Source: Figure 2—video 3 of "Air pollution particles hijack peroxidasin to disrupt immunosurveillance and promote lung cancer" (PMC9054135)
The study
The authors give mice fine particles from polluted air (PM1) or tobacco smoke (TSP) through the trachea, and study the lung tissue, its matrix, T cells and tumour growth.

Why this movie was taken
It is one of three matched ex vivo movies of T cells on lung slices (native, PM1-exposed, TSP-exposed); this is the TSP one. Mice received particles and lungs were studied after 7 days of exposure; the lung was cut as a 50 µm frozen section. Jurkat T cells (a human T cell line), loaded with the live-cell dye Calcein-AM (green), were placed at one side of the slice, left for 1 h at 37°C and gently washed. The chemokine IP-10 (CXCL10) was added at the other side before confocal imaging. The tissue itself is not labelled in this movie. Single panel. The methods give one image every 3 min for 1 h, but the file has about 55 distinct frames, so the real interval is uncertain. No clock or scale bar; the direction of the IP-10 source in the frame is not stated.

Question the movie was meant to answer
How do T cells move, if at all, on lung tissue from TSP-exposed mice, in distance, displacement and speed?

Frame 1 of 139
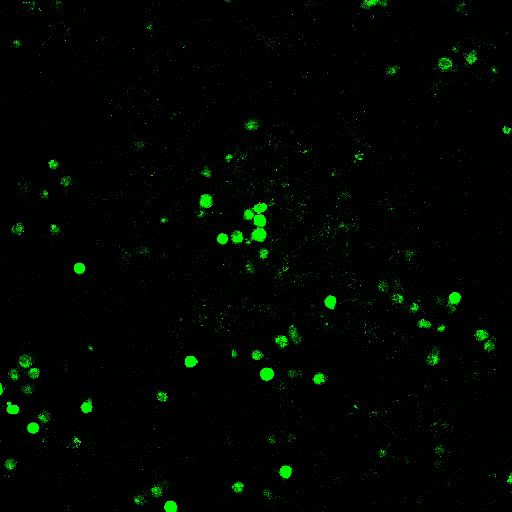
Human Jurkat T cells have settled on a 50 µm frozen slice of lung from a mouse exposed to tobacco-smoke particles for 7 days. Freezing and sectioning kill most lung cells, so the slice acts mainly as a scaffold of matrix and cell remnants, and the Jurkat cells are the responsive part. Their esterases convert Calcein-AM into a fluorescent dye that intact membranes retain, so bright filled cells are alive.

In other work, IP-10 signals through CXCR3 and Gi proteins: the T cell polarises, extends an actin-rich front and contracts its rear. Travel also depends on how the matrix offers grip, pores and guiding fibres. The experiment asks whether this exposed matrix permits such movement; chemotaxis proper would need a bias toward the IP-10 source, whose direction is unknown here.

At the start, the T cells are sparse and mostly round, singly or in small groups, including a tight cluster near the centre. Few are elongated and none shows a clear leading edge and tail, so most look unpolarised, though one frame cannot reveal motion. The dimmer, grainy cells probably lie outside the focal plane or hold less dye, through weaker loading or leakage. The faint speckle between cells may be tissue autofluorescence.

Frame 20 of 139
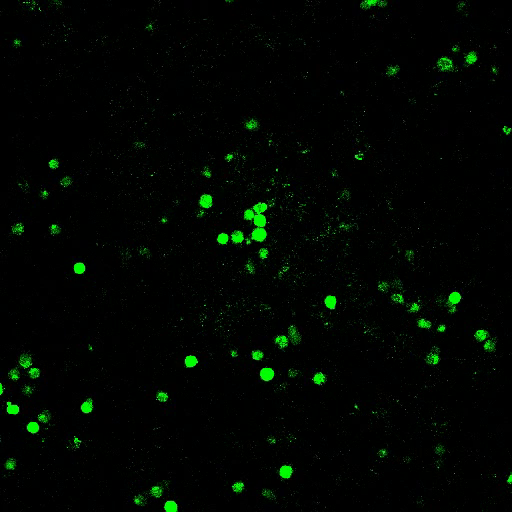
The T cells are holding their positions: across this interval the typical cell shifts by only a few hundredths of its diameter. The central cluster keeps the same arrangement and contacts, and isolated cells show no new leading edge or trailing tail. The bright cells keep their Calcein, so their membranes are still intact and death does not explain their stillness. The dim, grainy cells change slightly: nearly all of them brighten, typically by about a tenth. Washed cells have little dye left to load, so more of each cell has probably entered the confocal section, although a small change in detection would look similar.

Only one new image is recorded here, perhaps ten minutes after the first if the file spans an hour. In fresh slices of human lung tumour, resident CD8 T cells crawl at about 3 µm/min in the stroma (PMC4600956), which would carry a cell several diameters in that time, though Jurkat cells are often slower. The cells may be receiving too little IP-10 so far, as it must diffuse across the slice, or may carry too little CXCR3 to polarise: in another study only about 2% of control Jurkat cells stained for it (PMC514893). Alternatively, the TSP-exposed matrix may offer poor grip or hold them too firmly. This movie alone cannot separate these; the matched native slice is the needed comparison.

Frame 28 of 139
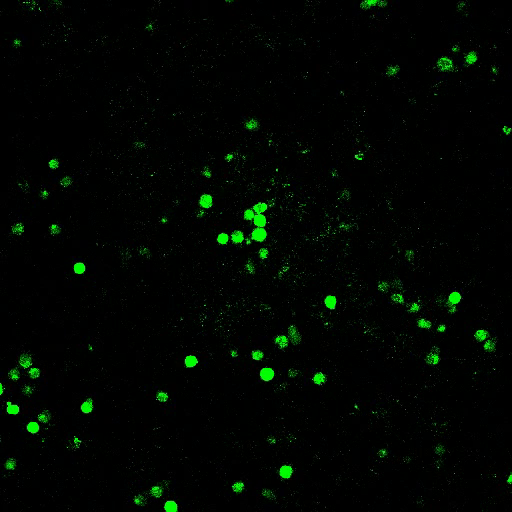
The T cells look exactly as before: the central cluster keeps every contact, and none of the isolated cells extends a front or retracts a rear. Even the fine grain within the dim cells is unchanged, so the file is holding the same image and no new moment of the cells' behaviour is recorded. This stretch therefore adds nothing to the evidence that they are not migrating, or that their membranes remain intact.

The picture can still narrow the explanation for the stillness seen so far. Cells with no touching neighbour have stayed put as well as clustered ones, so adhesion between T cells cannot be the only thing holding them. Stillness across the whole field fits a shared cause, such as too little IP-10 signal, too little CXCR3, or a surface that gives poor grip or holds cells too firmly, but does not say which.

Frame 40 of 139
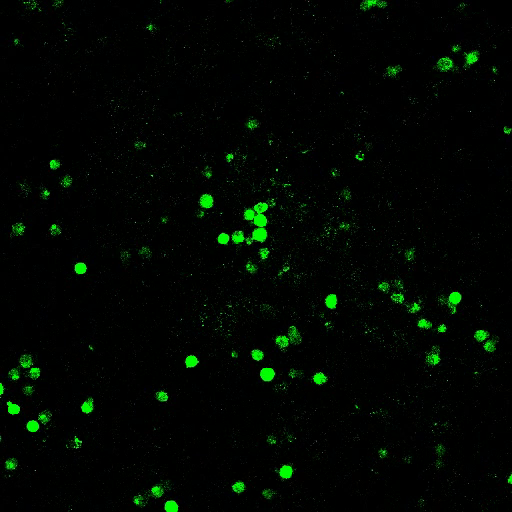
The T cells are still not migrating, and this is a new image, so real time has passed. The central cluster keeps its contacts. Cells on one side of the field shift slightly the same way, typically by about a twentieth of a diameter or a little more, and those on the other side less. That fits slight drift or settling of the slice rather than chemotaxis, and would add false distance to tracks.

The Calcein signal changes more than the positions do. Most dim cells brighten again, including those in the right-hand chain, while a few grainy cells just above the central cluster fade. Gains and losses together suggest that the confocal section now passes through the cells at a different depth. In the upper-right group one cell begins to look longer because faint lobes appear at its two ends while its body stays put; it may be spreading, or other material may be coming into focus beside it. One bright isolated cell below and to the right of the cluster becomes slightly oval, which could be a real change in cortical shape, but it makes no sustained front and tail.

Weak IP-10 signalling remains possible: a small chemokine can take over an hour to diffuse a millimetre in still fluid, so a distant source may barely have reached them. Strong retention by the exposed matrix also remains possible. The bright cells keep their Calcein, so loss of membrane integrity still does not explain the stillness.

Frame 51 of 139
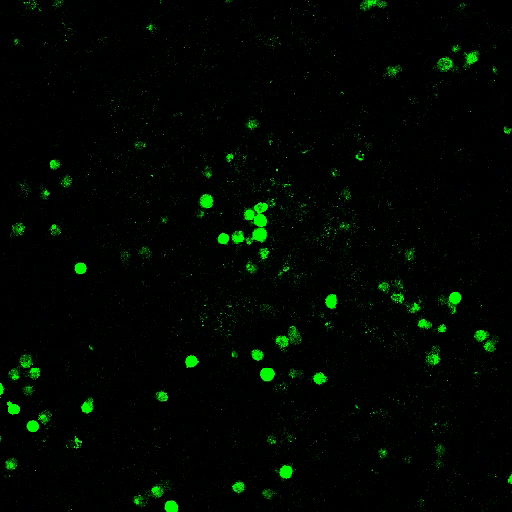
The T cells show no change at all: the central cluster, the looser groups and the isolated cells keep their positions, outlines and contacts, and even the grain inside the dim cells is the same. The file is holding one image, so no new behaviour is recorded here. This stretch should not count as extra minutes without migration, nor should speeds be worked out from frame number alone.

The stillness seen so far does not show that the cells are failing to push forward at all. In other work, T cell lamellipodia are thin and extend and retract within seconds to minutes; they hold little Calcein and could be missed between widely spaced images. The compact cell bodies argue against sustained polarisation and travel, but not against brief probing of the matrix that fails to gain grip.

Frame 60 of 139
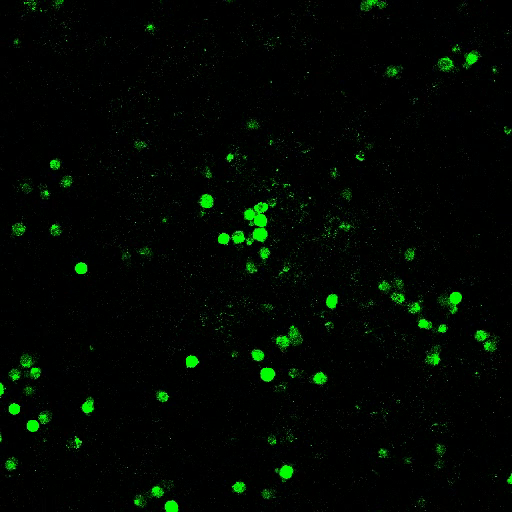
The T cells still do not migrate in this new image. The central cluster and the looser chains keep their neighbours. Nearly all cells shift together by a tiny fraction of a cell diameter, which fits continued drift of the slice, not crawling or a response to IP-10.

One bright cell near the edge of the field loses a small bud from its side, and its body turns from oval to round while staying in place. That could be a bleb or short protrusion drawn back by cortical actomyosin, which would mean that its cortex is active even though it does not travel. A neighbouring fragment that detached or left focus could look the same. A single bud cannot show whether cells probe the matrix and fail to grip.

Elsewhere, Calcein signal is gained. The cell in the upper-right group lengthens further through the faint lobes at its ends, and a faint nub becomes clear on the side of an isolated bright cell well below the central cluster. Because dim cells across the field also brighten, these additions may be material entering the confocal section rather than protrusions being built; neither cell body moves toward them. The bright cells keep their Calcein, so cells with intact membranes are failing to migrate.

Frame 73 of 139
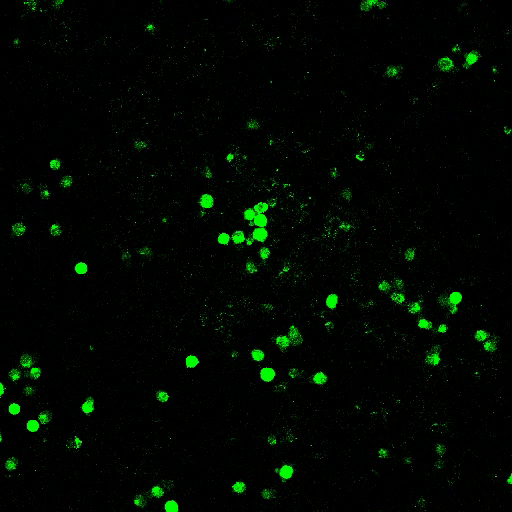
The T cells show no detectable change: the central cluster, the chains and the isolated cells keep their positions, outlines and contacts, and none crawls or loses its Calcein. The grain within the dim cells and the speckle of the tissue between them also match point for point. Living cells and detector noise would alter such detail between separate scans, so this stretch repeats one image and adds no real time.

It therefore cannot show whether IP-10 has now reached the cells, or whether the exposed matrix is denying them grip. The bright cell that lost its bud has not formed another, but that does not separate a retracted bleb from a lost fragment when no new moment was recorded. The case that these cells are not migrating still rests on the few separate images so far, in which the grain changed while the cells stayed put.

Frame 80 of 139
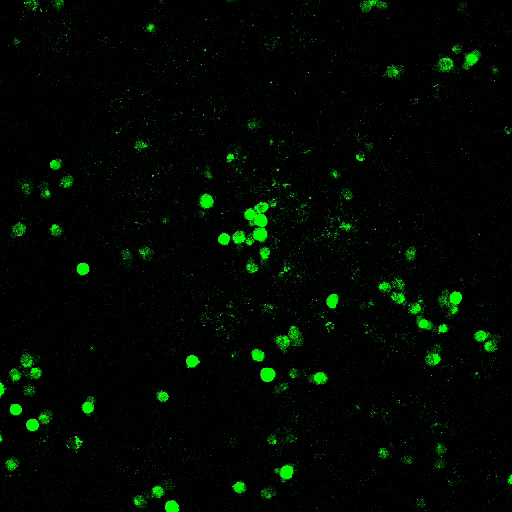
The T cells are still not migrating, and this is a new image. The central cluster and the chains of cells keep their neighbours, and nearly all cells shift by only a trace, as with the earlier drift.

Two bright, round cells on the left of the field are small exceptions. Each moves the same way by roughly an eighth to a sixth of its diameter, more than the cells around it, so slice drift alone does not explain the shift. A third bright cell beside one of them moves less, by about a twelfth, and in a different direction. None develops a front or tail, so they are probably loosely attached and rocking or being nudged by fluid; slow crawling with thin, dye-poor protrusions is possible but would need to continue in later images. If they are loose, the matrix is not holding every cell firmly, which slightly favours poor grip or weak IP-10 signalling over strong retention, at least for these cells.

Most cells across the field gain Calcein signal again, the dim ones most. The lobes on the upper-right cell and the nub on the isolated cell below the cluster brighten in step with them, which makes entry into the confocal section more likely than growth of new protrusions. The bright cells still retain Calcein.

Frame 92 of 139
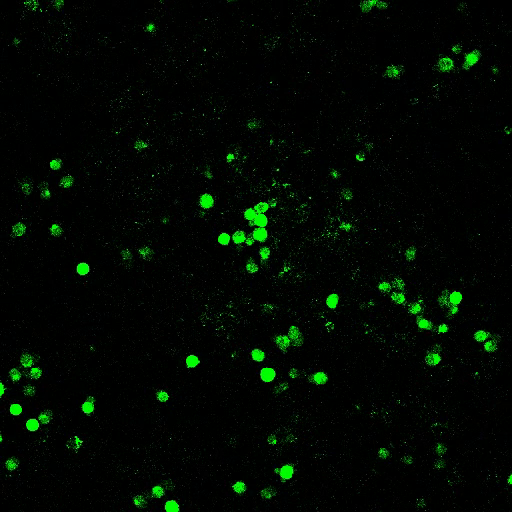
The T cells show no detectable change: the central cluster and the chains keep their contacts, the isolated cells keep their outlines, and no bright cell loses its Calcein. The grain inside the dim cells and the tissue speckle also match point for point, so this is one repeated image and adds no real time.

The round cells on the left that had shifted have moved no further. That cannot decide between loose cells nudged by fluid and slow crawling, because no new moment was recorded. For the same reason, the isolated bright cell below the central cluster keeps the small nub on its side, but this persistence does not make it a stable protrusion. It could be a bleb, a short front or tail, attached debris or part of a deeper cell, and only new images showing the cell body following it would suggest crawling. Neither the IP-10 signal nor the matrix grip is tested further here.

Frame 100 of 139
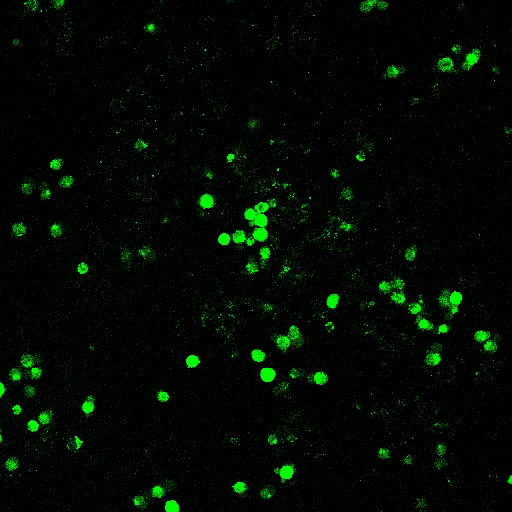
Three bright, round T cells on the left lose Calcein signal and turn grainy, while most cells elsewhere stay bright or brighten. Their signal falls by at least a quarter to a half, and probably more, because it was too bright to be fully recorded before. Field-wide bleaching would not spare their neighbours. All three are cells that had just shifted slightly, and the one that loses most is the cell that lost its bud.

They may be leaking dye as their membranes fail, or shrinking as they die. Alternatively, loosely attached cells may have risen or sunk, or the focal plane may have moved past them, so the confocal section now cuts a smaller cap of each. The former bud cell looks about a quarter narrower, which fits either shrinkage or a cap. One of the others is dimmer in its middle than around its rim, which a simple smaller cap does not explain well and which leans toward loss or rearrangement of dye inside it. A shared change of focus cannot be excluded, because cells at different depths can dim and brighten together. Recovery of the signal would favour vertical movement.

None of the three forms a front and tail, and the rest of the population still does not migrate. The isolated cell with the nub has not moved its body toward it, so that nub still shows no productive crawling. Most bright cells keep their dye, so death cannot explain the general lack of migration.

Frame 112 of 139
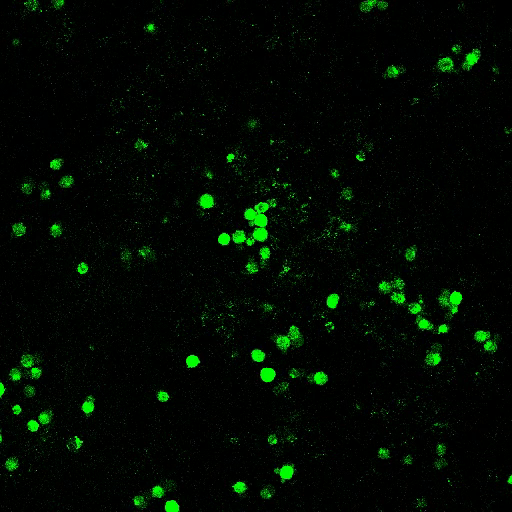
The T cells show no detectable change: the central cluster and the chains keep their contacts, isolated cells keep their outlines, and none forms a front or tail. The grain inside the dim cells and the tissue speckle also match throughout, so this is one repeated image and adds no real time.

The three cells on the left that dimmed neither recover nor fade further. That leaves both explanations open: if membranes had failed, Calcein should keep draining over the following minutes, whereas loose cells that had moved vertically could brighten again, but neither can be tested without a new time point. The nub on the isolated cell below the cluster also persists without its cell body following, which again says nothing about whether it is a stable protrusion. Whether IP-10 has reached these cells, or the exposed matrix is denying them grip, is not tested further here.

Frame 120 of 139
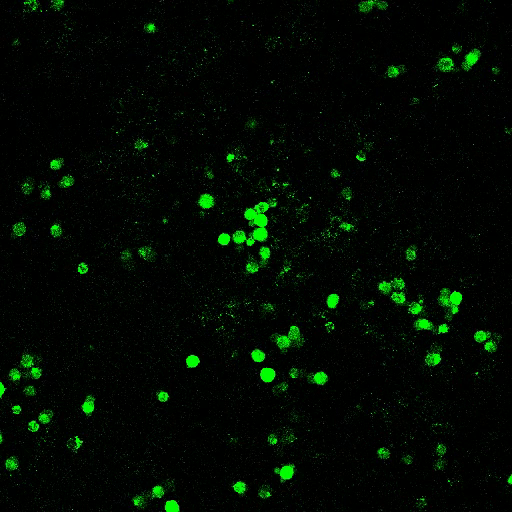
The three T cells on the left that had dimmed lose still more Calcein in this new image: two fall by about another seventh, and the third, in the lower-left group, by more than a quarter, so that it too now looks grainy with a dye-poor interior. None travels or forms a front and tail. Continued decline without recovery fits dye draining through failing membranes, though cells still rising or sinking out of the confocal section could also do this.

The rest of the population helps to weigh these. Dim cells in the right-hand chain still gain a little, probably as more of each enters the section, but the rise across the field has nearly stopped: the typical cell gains only about 1%, against 5–12% at each earlier new image. If one shared focus drift caused everything, the losses should be slowing too. The three cells are therefore more likely changing by themselves, through leakage or by lifting away.

The T cells still do not migrate. The central cluster and the chains keep their neighbours, and the isolated cell with the nub still leaves its body in place, which weakens the case that the nub is a productive front.

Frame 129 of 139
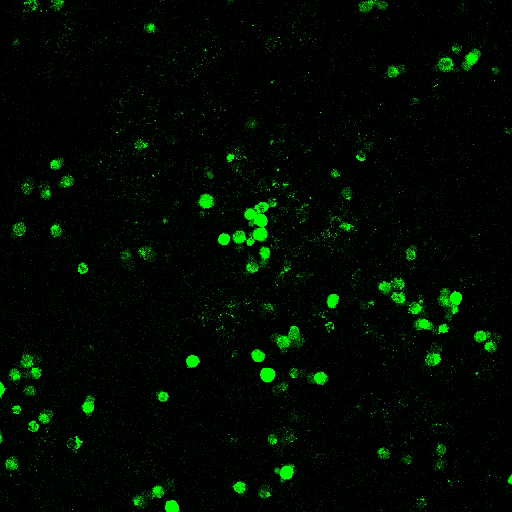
The T cells show no detectable change: the central cluster and the right-hand chain keep their contacts, isolated cells keep their outlines, and none forms a front or tail. The grain inside the dim cells and the tissue speckle again match point for point, so this is one repeated image and adds no real time.

The three dimmed cells on the left and the chain cells that brightened hold their Calcein levels. Without a new time point, that cannot separate continuing dye leakage from a change in which part of each cell lies in the confocal section.

"Non-migrating" is the right word for this population, rather than "arrested", because these cells were never seen to crawl and then stop. They may never have polarised toward IP-10 or gained grip on the exposed matrix, and this interval tests neither.

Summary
Living Jurkat T cells, which retain Calcein behind intact membranes, rest on a largely dead lung scaffold. To migrate toward IP-10 they would need CXCR3 signalling, polarisation and grip on the matrix, and almost none shows these steps. The file holds only seven separate images (new ones at frames 20, 40, 60, 80, 100 and 120), about 10 min apart if it spans an hour. The central cluster and the chains keep their neighbours throughout. A shared shift of about a tenth of a cell diameter fits slice drift.

What changes most is the Calcein signal. Most cells, especially dim ones, brighten from image to image until the rise levels off by frame 120, probably as more of each enters the confocal section; empty areas also brighten, so a change in detection or dye in the medium may add to it. A few grainy cells above the cluster fade from frame 40. One cell loses a bud at frame 60, two bright cells on the left shift slightly more than their neighbours at frame 80, and three bright cells there, including these two, dim at frame 100 and again at 120. Most bright cells stay bright, so death does not explain the general immobility.

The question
These T cells essentially do not migrate. Of 62 cells followed through all seven images, the median net shift is about an eighth of a cell diameter, and about half of that after removing drift; 95% shift less than a quarter, and the largest shift is a third. If Jurkat cells are about 11 µm wide and the file spans an hour, even the largest net speed is about 0.06 µm/min; at the stated 3 min interval the movie would cover only 18 min and that speed would be about 0.2 µm/min. Both are far below the 1 µm/min average track speed another study used as its cut-off for motile Jurkat cells (PMC7231302).

On the matched native slice, over the same number of images, the most mobile tenth of followed cells shift by at least about half a diameter, against a sixth here, and several visibly leave their places; the PM1 slice is as still as this one. This fits a restraining effect of the exposed tissue, but it is one movie each with uncertain intervals. It does not test chemotaxis, since the IP-10 direction is unknown and few control Jurkat cells stained for CXCR3 in another study (PMC514893).

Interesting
1. The cell that loses its bud is also one of the two that shift at frame 80, and it loses the most Calcein by frame 100. It may have blebbed before its membrane failed, or be loosely attached and lifting out of focus. The link is fairly certain, the cause is not. Z-stacks with annexin V and a membrane-impermeant DNA dye would test it.

2. One cell in the upper-right group becomes twice as long as wide by frame 120, through faint lobes at both ends while its body stays put. It may have spread without gaining grip, but other material coming into focus is more likely, because the lobes brighten in step with dim cells elsewhere. Another isolated bright cell near the right-hand chain turns slowly more oval without dimming, which may be a real shape change. Confidence is low. Membrane and F-actin reporters in 3D would separate these.

3. The three dimming cells lie outside the central cluster, whose bright cells persist. Contacts may anchor or protect cells, but so few cells could differ by chance or depth. Confidence is low. Repeating at several cell densities, with gentle flow and viability dyes, would test it.

